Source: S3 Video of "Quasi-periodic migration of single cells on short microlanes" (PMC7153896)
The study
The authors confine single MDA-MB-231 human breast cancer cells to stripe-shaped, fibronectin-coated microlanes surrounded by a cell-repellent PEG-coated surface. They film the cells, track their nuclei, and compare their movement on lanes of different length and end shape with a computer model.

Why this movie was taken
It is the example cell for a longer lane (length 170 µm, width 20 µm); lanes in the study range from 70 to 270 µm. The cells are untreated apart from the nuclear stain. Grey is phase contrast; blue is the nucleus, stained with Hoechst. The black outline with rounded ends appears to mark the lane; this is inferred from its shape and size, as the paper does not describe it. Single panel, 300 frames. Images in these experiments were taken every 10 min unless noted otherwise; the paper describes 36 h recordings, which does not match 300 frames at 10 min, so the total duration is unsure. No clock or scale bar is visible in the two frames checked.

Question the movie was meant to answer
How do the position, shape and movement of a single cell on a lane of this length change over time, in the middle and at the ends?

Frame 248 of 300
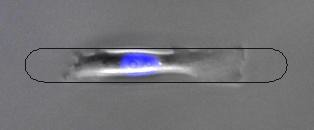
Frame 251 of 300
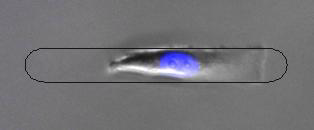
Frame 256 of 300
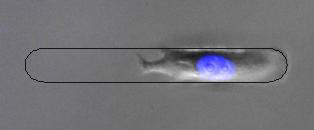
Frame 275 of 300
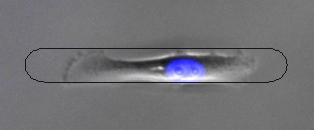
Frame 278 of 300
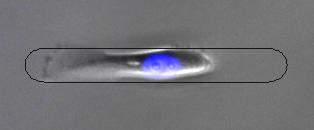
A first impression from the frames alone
A phase-bright perinuclear rod is on the leading side of the nucleus once each late run is under way, and changes sides although the nucleoli keep their order. Seen: a small bright spot lies at the far-tip end of the nucleus at 240 and 248 (cell heading to the far tip). A larger bright rod, roughly 5-8 µm long, lies on the original-tip side at 256-283, already there before the cell turned back. At 291 small bright spots lie on both sides, and at 300 an elongated one lies on the far-tip side, which is the new front again. Note 17 recorded only that it stayed on one side and went from behind to ahead. The later frames show it, or a second similar body, on the opposite side after the sixth reversal, while the two nucleoli seem to keep their order. Inference: an organelle or vesicle cluster near the centrosome/Golgi, or a vacuole carried by cytoplasmic flow, may be relocated past the nucleus at a reversal, possibly before the body turns. It could also be two unrelated vesicles.

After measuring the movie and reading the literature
Separate bright specks beside the nucleus, not one
Late in the film of one shuttling cancer cell, bright specks appear on either side of the nucleus, but at the one clear test they sit on both sides at once, so a single speck carried past the nucleus at each turn does not fit.

First, what could not be tested: nothing in these movies labels an organelle, so the identity of the bright bodies is unknown, and one of the two apparent side changes falls in a gap where no body is seen.

A cancer cell shuttling on a 170 µm lane was reported to carry a bright rod that sits ahead of its nucleus and swaps sides when the cell turns. The bright bodies are real and lie on the stated sides. The swap of one body is not supported.

I centred each frame on the nucleus and scored small bright blobs beside it. Three episodes stand out in one cell. A tiny dot touches the far-tip end of the nucleus to frame 250 and is lost at 251, mid-run. A larger body appears on the opposite side at 255-256, some 6-7 µm out, then settles against the nucleus. It is up to about 8 µm long, resolves as two beads, separates at 291-293 and has faded by 300. A third appears on the far-tip side at about 284-289, drifts in to 292-294, then out again by 300.

The decisive point is overlap. In 7 frames (289, 291-296) both sides are occupied, so the late far-tip body is not the other one moved across. That excludes 1 of 2 apparent side changes. At 250-256 a hidden passage remains possible, though the new body begins away from the nucleus and is larger.

A front bias is weak. Of 56 late detections 41 lead, 9 trail and 6 fall while the nucleus is slow, from three episodes only. The long-lived body is present while trailing, and stays after its side becomes the rear. Bodies precede 2 of 3 late turns and none was detected at the earlier turns; a single dot seen by eye at frame 58 shows that small bodies can occur earlier. In S1, hits stay on one side in 65 of 70 frames through many turns, and are more often trailing (44) than leading (24), though some are edge halo. S2 has no hits, at lower contrast.

The best reading is vesicle traffic by at least two separate bodies; vesicle identity, motor and fading mechanism are inferred or untested. All seven main figures of the source paper were viewed, and the text passages read do not discuss these bodies. The nearest opened paper, PMC8534269, already shows autophagosomes and lysosomes in front of the nucleus on fibronectin lines; nothing established is left as new here. The reader's own refuting outcome, separate bodies on each side, is met at the turn at 290.

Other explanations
(a) One organelle or cluster relocated past the nucleus at each reversal: about 3%. Against: both sides occupied at 289-296. A single hidden passage only at 250-256: about 9%; for it, the timing of loss and appearance; against it, first position away from the nucleus and different size.
(b) A weak front bias among many vesicles, compatible with the main reading: about 15%. For: 41 leading versus 9 trailing of 56 hits. Against: 3 episodes in 1 cell; body (2) is present at 255-261 while trailing and stays at 291-296 after its side became the rear; dot (1) is lost mid-run; in S1 the favoured side is more often trailing (44) than leading (24).
(c) Optical artefact for the bodies as a whole: about 5%. Multi-frame persistence and contrast argue against it. A focus or thickness change could still explain appearance and loss, for example at 250-251; nuclear texture and background show no step after 235, but there is no z information.
(d) Nuclear rotation: under 2%; nucleoli keep their order.

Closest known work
Nearest: PMC8534269 (opened in passages). HEK-HT cells on 10 µm fibronectin lines: LC3-positive autophagosomes and autolysosomes, and lysosomes, lie mostly in front of the nucleus during migration, less sharply in Ras-transformed cells. Same: vesicles near the nucleus on lines, front bias. Different: labelled, many cells, 2 h, no reversal tracking in the passages read.
PMC7195445 (opened in passages): RPE1 on 10 µm lines; Golgi and MTOC lie on the same side, Golgi used as direction marker. Different: distribution maps, no reversal timing in those passages.
PMC9179490 (abstract only): centrosome preferentially behind the nucleus in migrating Dictyostelium.
PMC4179697, PMC9203271 (abstracts only): macropinosome formation, maturation and shrinkage, a possible identity only.
Left as new: nothing established; only the unlabelled, single-cell timing of bodies around two turns, untested elsewhere.

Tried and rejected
Needed tests. (1) Identity by centrosome, Golgi or endosome labels: cannot be run here. (2) One body crossing the nucleus: nuclear-centred kymograph of all 300 frames shows no crossing track, but a dim body over the nucleus could be missed, and 251-254 shows none. (3) Coexistence: found at 289-296; not testable at 250-256. (4) Locking to reversals: 2 of 3 late turns preceded, 1 followed; no persistent body at the earlier turns. (5) Other cells: S1 and S2 scored in every frame, no side change. (6) Focus or splice step: none after 235.
Changed after checking: 'at least three bodies' narrowed to 'at least two'; a dot at frame 58 is now reported; probability lowered for the open 250-256 gap. No p value was given to 41 versus 9, which rests on three episodes.

